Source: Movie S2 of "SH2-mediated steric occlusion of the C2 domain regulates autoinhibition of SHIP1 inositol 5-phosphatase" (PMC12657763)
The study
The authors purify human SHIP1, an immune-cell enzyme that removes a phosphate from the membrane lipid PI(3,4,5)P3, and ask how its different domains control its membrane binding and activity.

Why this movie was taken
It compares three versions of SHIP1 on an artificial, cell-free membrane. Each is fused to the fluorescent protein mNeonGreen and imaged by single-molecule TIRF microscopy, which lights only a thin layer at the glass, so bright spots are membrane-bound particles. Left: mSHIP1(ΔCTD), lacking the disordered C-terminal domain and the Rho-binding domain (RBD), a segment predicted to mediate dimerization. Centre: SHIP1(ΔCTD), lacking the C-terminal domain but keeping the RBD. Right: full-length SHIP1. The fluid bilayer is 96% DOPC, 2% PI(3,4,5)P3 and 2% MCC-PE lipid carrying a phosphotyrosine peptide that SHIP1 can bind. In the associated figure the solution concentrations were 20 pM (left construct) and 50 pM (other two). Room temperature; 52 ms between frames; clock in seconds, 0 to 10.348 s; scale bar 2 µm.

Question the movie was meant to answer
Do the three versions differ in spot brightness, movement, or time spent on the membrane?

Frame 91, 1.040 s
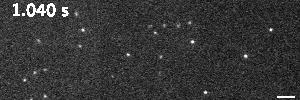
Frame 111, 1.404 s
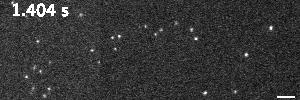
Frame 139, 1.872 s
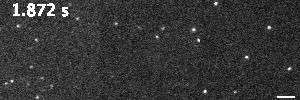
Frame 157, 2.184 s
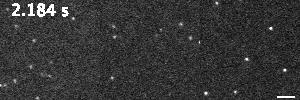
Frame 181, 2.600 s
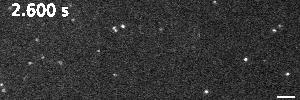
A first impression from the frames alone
A full-length particle is confined for about 5 s, then moves and leaves the field. Seen: across the sampled frames from about 0.57 to 5.30 s this particle stays within roughly 0.25-0.3 µm. It then moves by about 0.5-0.6 µm, mostly around 6.03-6.45 s, and leaves at the field edge after 7.18 s. Neighbouring full-length particles do not share the shift, so stage drift is unlikely. Free diffusion with one constant coefficient should not give seconds of confinement followed by a comparable move in a fraction of a second. Inference: the bound enzyme may change its number of contacts (peptide, PI(3,4,5)P3, second subunit), or escape from a bilayer defect. The notes describe pauses within short intervals but not this whole-life change of state, and pooling such states would blur the construct comparison.

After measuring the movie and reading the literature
One enzyme particle stops, then moves again
One fluorescent SHIP1 particle drifted slowly on an artificial membrane, stayed fixed at one point for 2.7 seconds and then moved off; a flaw in the membrane or glass is the likeliest cause, but this movie cannot test it.

What was not tested comes first: nothing available here can show why the particle stopped. There is no lipid tracer, peptide-free bilayer or SH2 mutant, and no second particle stopped at the same point.

What is seen concerns one particle. The reader noticed a full-length SHIP1 particle that seemed confined for about five seconds and then moved. Tracking every unique frame confirms a stop and a later move but changes the timing. The particle drifts slowly until about 2.7 s, is fixed from 2.76 to 5.46 s, and then leaves, with its largest shift of 0.68 µm between 5.98 and 6.40 s before the field edge cuts its image. While held, its position varies by 13-17 nm. A single diffusion coefficient is rejected for this track (gain 80.8 against at most 12.1 in simulations), and neighbours move in other directions.

The particle is about twice as bright before 5.07 s as after, though clipping makes the ratio approximate. It looks like a dimer that loses one visible tag, and is released about 0.4 s later. The evidence on a causal link is divided. Apparent mobility rises at 7 of 14 such drops in all panels and 4 of 9 in full length, yet the target stayed fixed for seven frames after its drop, and the tag bleaches with a time constant of 2.7 s.

Are such stops common? A 60-nm rule finds 12 in 11 of 70 tracks, in all three panels. Rechecking weakened this: only five have measured motion on both sides (1 left, 1 centre, 3 right), a 45-nm rule leaves three (none left), and simulation with each track's own coefficient predicts about three of the twelve. Stops are not commoner in bright particles (3 in 792 frames, against 9 in 2,099 dim frames). Full-length protein is therefore probably not required, but counts are small.

The best explanation remains brief pinning to a bilayer flaw or the glass, at 55%. More contacts with mobile lipids or peptides stands at 20%, and release by subunit loss at 10%.

Fig. 6 pools step sizes, brightness and dwell times; no within-track stop was found in the parts read. The nearest published event is a lipid analogue switching mobility in supported DOPC; the same laboratory attributes immobile SHIP1 spots to defects. What remains new is one timed example in full-length SHIP1.

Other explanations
1. More contacts with lipids or peptides, about 20%. For: dimers are expected to be slower, and while bright and mobile the target's 0.029 µm²/s is near the paper's slow component, 0.028. Against: contacts with a fluid bilayer should slow rather than fix a particle (inference), and it was bright and mobile for about 2.2 s before stopping. Untested: needs a peptide-free bilayer and SH2 mutant.

2. Loss of the second subunit causes release, about 10%. For: brightness halves about 0.4 s before release. Across all panels, apparent D rises at least 1.6-fold at 7 of 14 two-to-one drops, more often than it falls (2 of 14); in full-length, 4 of 9 rise, 2 fall, 3 are unchanged. Against: the target stays fixed for 7 frames after its drop; a random drop would fall in the last 0.4 s of this stop about 15% of the time; dimmer spots are localised less well, which inflates D; the tag bleaches with time constant 2.7 s. Bleaching and subunit loss cannot be told apart here.

3. Two molecules joined in one track, about 5% for the stop and move. No gap there. At 0.42-0.47 s a dim spot almost vanishes and a bright one appears beside it; joining, blinking and replacement all remain possible.

4. One coefficient, drift or repeated frames: below 2%. The remaining about 8% is unassigned.

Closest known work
Nearest: PMC4021860 (opened): in mica-supported DOPC a single lipid analogue is seen switching between two mobility states, with slow molecules attributed to transient contact with the support. Same kind of event; differs in probe and substrate.

PMC10448276 (opened; same laboratory, SHIP1): non-diffusing SHIP1 spots attributed to diffraction-limited bilayer defects. Differs: no stop-then-move in the passages read.

PMC9470164 (opened): PIP5KB tracks switch between slow and fast as dimers form; particles immobile throughout (1-5%) are filtered out. Differs in enzyme and in being slow, not fixed.

PMC9114391 (opened): stop-and-go motion of the TOM complex on a hydrogel. Differs in being transmembrane.

PMC11957375 (opened): DOPC bilayers have heterogeneous mobility, but no localised slow spots were found, which speaks mildly against fixed defects.

Left as new: one timed example in full-length SHIP1, with its brightness on the same trace.

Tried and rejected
Stage drift. One diffusion coefficient for the target. A stop special to bright, dimer-like particles (3 bright, 9 dim, no enrichment). A shared defect shown by repeat visits (0 other particles stopped at the target point; one centre site has detections at several unrelated times, too few to conclude). My first claim that all 12 stops are far above Brownian expectation: it used only full-length mobile coefficients; with per-track coefficients the excess is small and some stops are whole-track immobility. Movie S1 as a control.

